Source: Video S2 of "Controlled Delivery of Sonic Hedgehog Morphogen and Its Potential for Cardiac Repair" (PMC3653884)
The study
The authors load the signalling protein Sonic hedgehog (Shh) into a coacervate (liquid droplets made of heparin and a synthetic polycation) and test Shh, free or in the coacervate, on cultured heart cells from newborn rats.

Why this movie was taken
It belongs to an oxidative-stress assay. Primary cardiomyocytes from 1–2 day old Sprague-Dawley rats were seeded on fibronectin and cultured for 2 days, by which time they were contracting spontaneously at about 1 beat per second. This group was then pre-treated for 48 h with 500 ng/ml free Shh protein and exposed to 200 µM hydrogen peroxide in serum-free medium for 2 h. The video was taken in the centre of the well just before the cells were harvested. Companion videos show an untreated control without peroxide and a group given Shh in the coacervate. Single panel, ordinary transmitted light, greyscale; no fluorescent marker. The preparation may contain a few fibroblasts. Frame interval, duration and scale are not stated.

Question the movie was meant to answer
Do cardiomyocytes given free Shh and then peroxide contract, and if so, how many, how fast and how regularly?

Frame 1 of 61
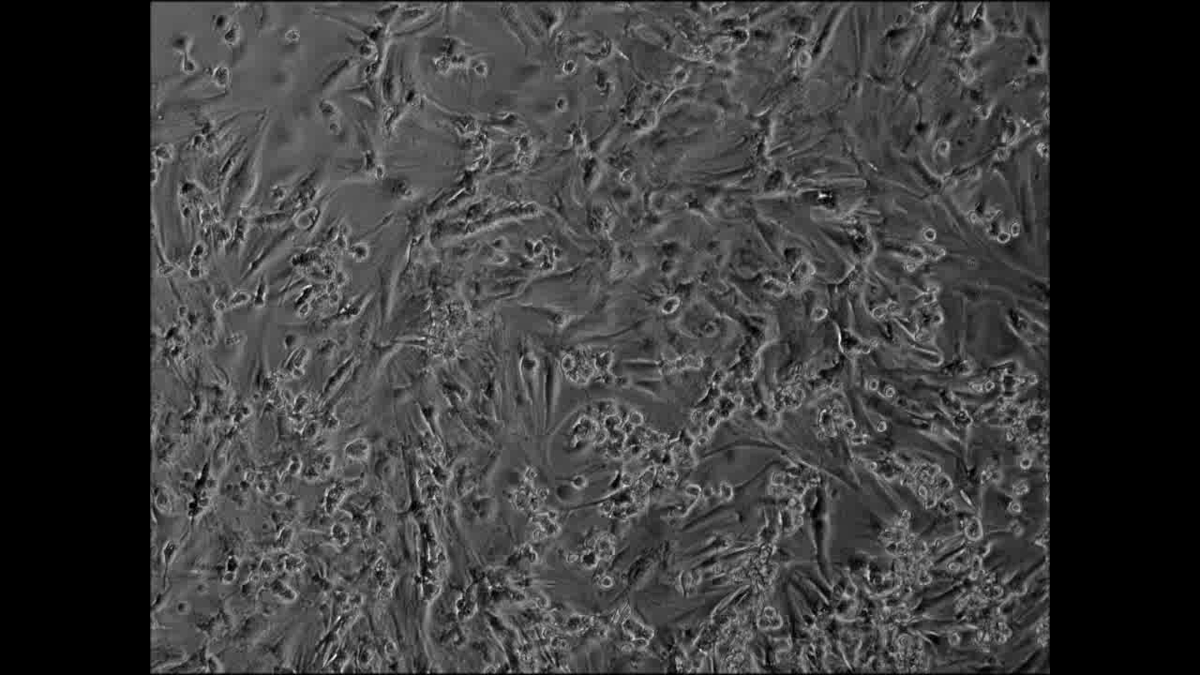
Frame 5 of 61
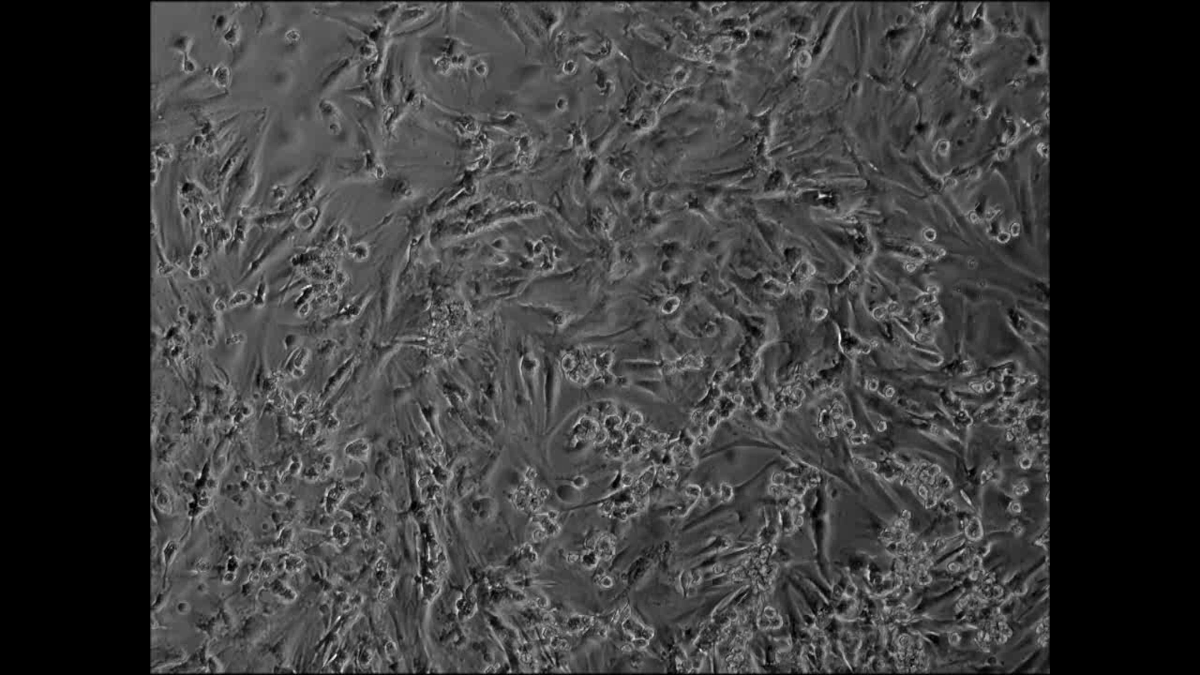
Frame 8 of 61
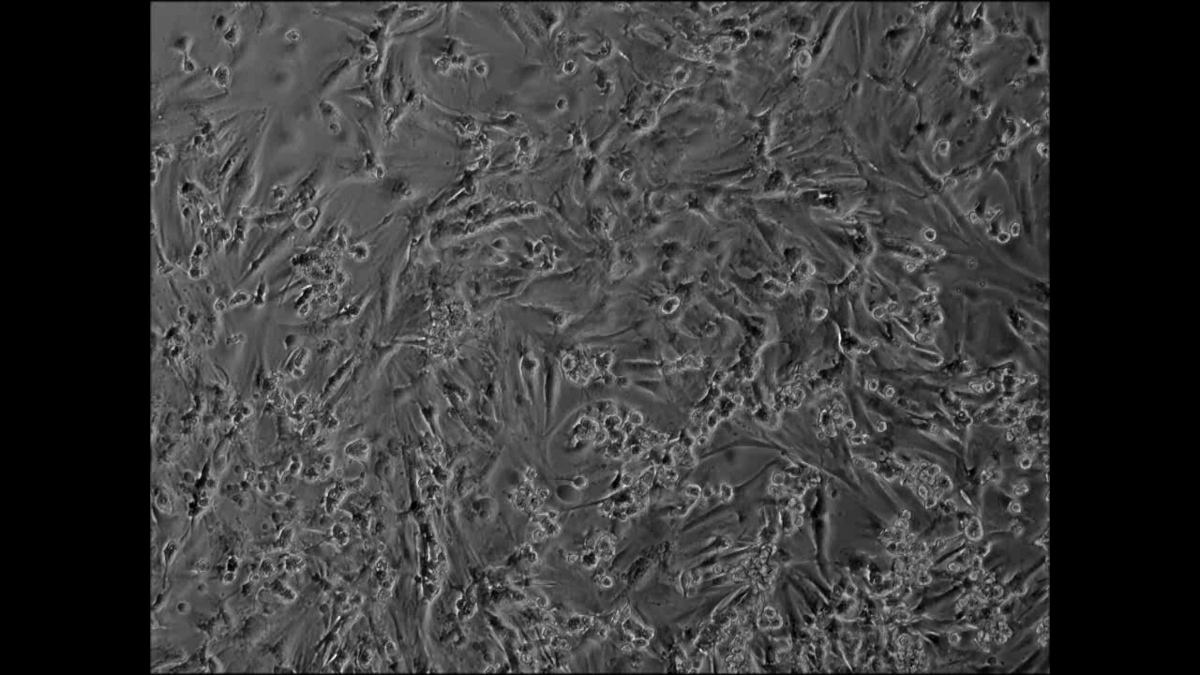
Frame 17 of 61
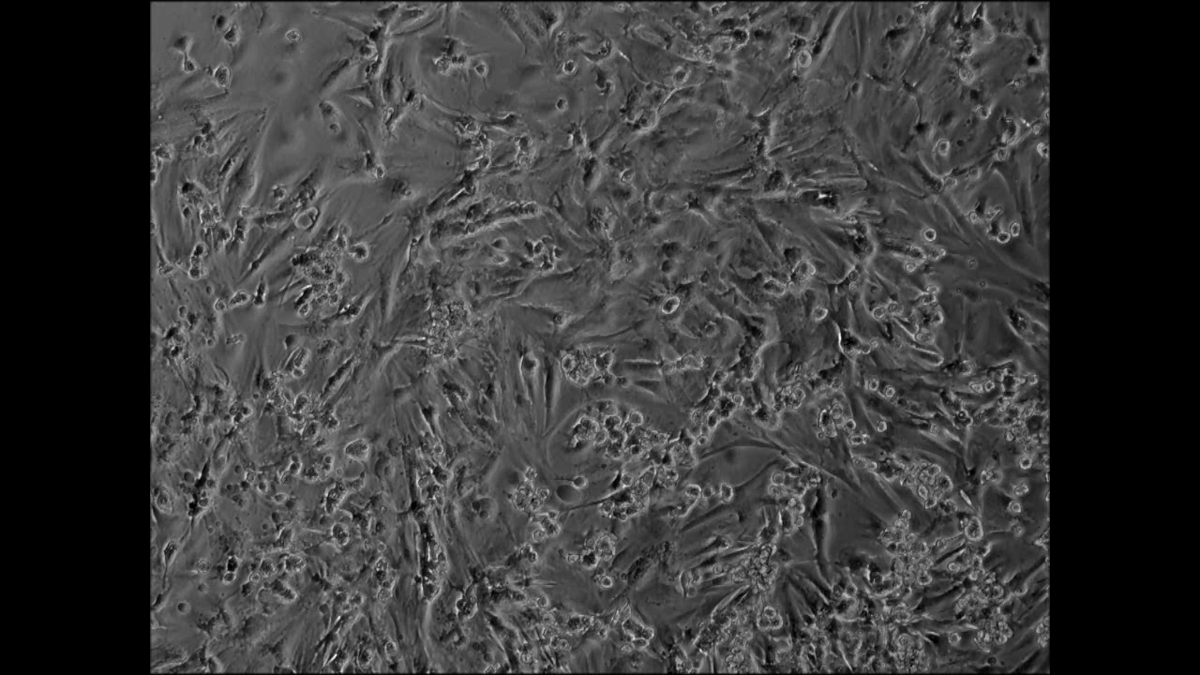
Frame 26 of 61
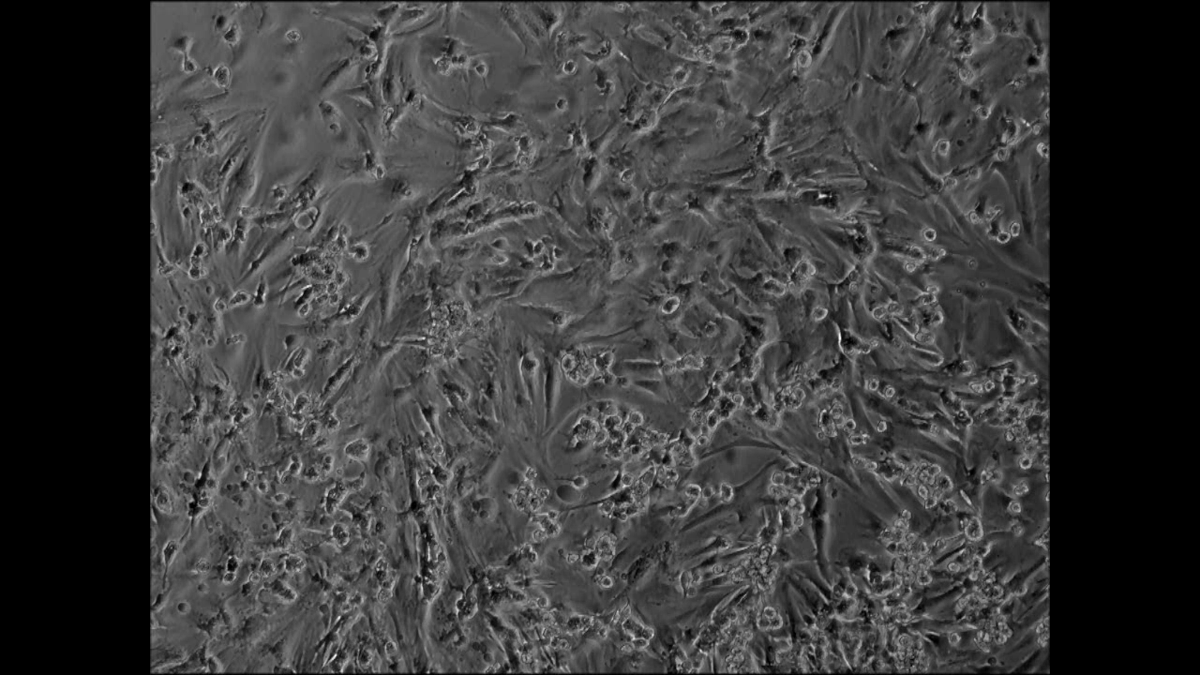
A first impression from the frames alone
Beating fails by loss of recruitment, with little change in rate. Seen: about eleven patches, clearly displaced over 1 to 2 per cent of the field, peak together near frames 26 and 56, while most spread cells do not move with them. By the same measure, the untreated companion moves 40 to 50 per cent of its field at about one beat per 33 frames, against about 30 here. Known: peroxide can impair gap-junction coupling, excitability and calcium handling. Inference: pacemaking and coupling survive in one island, so a beats-per-minute score taken there would look healthy although most of the layer does not follow. Few myocytes in this field would look the same.

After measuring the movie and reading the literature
One calm beating island among twitching heart cells
In one film of rat heart cells given free Shh and then peroxide, six of twelve moving patches beat together at about the control pace along the bottom edge, the other six move out of step (five of them fast), and most of the field shows no motion we can detect.

What cannot be tested comes first: with no view before peroxide, no peroxide-only movie, one well per group and no calcium or voltage signal, neither peroxide nor Shh can be shown to cause what follows.

The first reader saw a small group of heart cells beating at normal pace in an otherwise idle layer and concluded that recruitment fails while rate hardly changes. Half of that holds.

Each movie has about twenty distinct images and at most two beats. The untreated control behaves as one tissue: 47 of 47 moving patches share one slow waveform, with contractions starting at frames 26 and 59. In the free-Shh movie 2.2% of blocks move by the measure that gives 38% in the control. A group along the bottom edge contracts about 30-33 frames apart, indistinguishable from control at this sampling. Locked blocks are 0.0% at the top, 0.2% in the middle and 30% at the bottom, and matching for texture keeps the contrast.

The first reader missed the second behaviour. Only six of twelve moving patches follow the island. The other six do not (|r| 0.01-0.30); five alternate between successive images and one is intermediate. Only 1% of still windows alternate, so compression noise is unlikely. In the coacervate movie 22 of 24 patches are of the fast kind, none is smooth, and the best shared waveform locks two. So "little change in rate" holds for the island only; the rate of the fast patches cannot be read.

Some results cut the other way. By blocks, slow motion outweighs fast in the free-Shh movie (54% against 21%). A split-half test could not tell moving patches from still ones, and a few coacervate patches are weak enough to be partly noise. The mixed state appears in one of two peroxide movies.

The paper already says in words that beating was rapid and irregular in both Shh groups, with fewer cells beating under free Shh. Its only figure of this experiment shows caspase-3. Uncoupled contraction followed by quiet is described in rat myocyte sheets after reperfusion (PMC9852550). Ordinary oxidant injury is the likely cause, by inference.

What is left is modest: in this one field, control-pace beating and out-of-step twitching coexist, so a beats-per-minute score depends on where one looks. Filming the same field before and after peroxide, with and without Shh, at 50 or more images per second with a calcium dye, would test it.

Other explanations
(1) First reader's version, pure loss of recruitment with rate unchanged: small area and near-control island rate are real, but 6 of 12 patches do not follow that rhythm. "Loss" also needs a before view that does not exist. About 0.12 as the whole account.
(2) Few myocytes or a sparse field: S2 looks barer. Texture-matched, locked blocks are 82% in S1 against 9.5% in S2 (texture 20-30) and 65% against 0.8% (15-20), so visible texture alone does not explain it; but texture is not cell type. Freshly isolated cells were largely MHC-positive and BrdU was given, but this field was not stained. Contributory about 0.3, sole cause about 0.1.
(3) Out of step before peroxide, or serum-free medium alone: untestable here; S1 argues against it only if the cultures were alike. About 0.15.
(4) Codec noise or focus: unlikely for the five fast S2 patches; weak patches, including two or three in S3 with half-to-half agreement near 0.6, could be partly noise. About 0.05.
(5) Undersampling: about 10 distinct images per second if playback is real time, so the fast patches' rate cannot be read, and a smooth fast rhythm could look irregular. Limits the rate and irregularity claims, not the out-of-step result.
(6) Shh itself disturbs rhythm: untestable; about 0.05.

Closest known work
Nearest opened: PMC9852550 (passages). Neonatal rat ventricular myocyte sheets after ischaemia-reperfusion show spontaneous contractions "not coupled with neighboring cardiomyocytes", then quiescence; oxidising glutathione gave reentry in 8 of 10 sheets and in none untreated. Same: oxidative stress, same cell type, uncoupled contraction and quiet cells. Differs: reperfusion rather than 2 h peroxide, fluorescence, no Shh. Left as new: only the coexistence, in one field, of a control-pace synchronous group (6 of 12 patches) with out-of-step patches (6 of 12).
PMC3653884 (source, opened): same movies, fast irregular beating and fewer beating cells in words; no spatial or synchrony measure.
PMC6214459 (not opened, abstract): acute oxidative stress triggers fibrillation in whole rat atria.
PMC10760691 (not opened, abstract): smoke extract stops spontaneous beating of cultured rat myocytes.

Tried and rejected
A check optical flow on all movies gave no output; redone for S2 and small windows. Flow was unreliable in smooth areas (0.2-0.4 px in a bare S2 corner), so areas rest on grey-level change. Two coherence tests failed as noise tests: neighbouring still blocks reach |r| about 0.9 and split halves of still windows reach a median of 0.93-0.98, because codec settling is shared; the alternation null and between-beat change were used instead. In a check the S3 template was itself a fast patch, so it could not test for a slow island; a check searched for the best shared waveform and for smooth patches (0 of 24) instead. My first count, seven of thirteen unlocked patches, came without a locking test; it is now six of twelve, with one of the six intermediate. Kymographs show the S1 beat and flicker in S3; S2 shifts are too small to see by eye. Moving-area ratios depend on the cut.

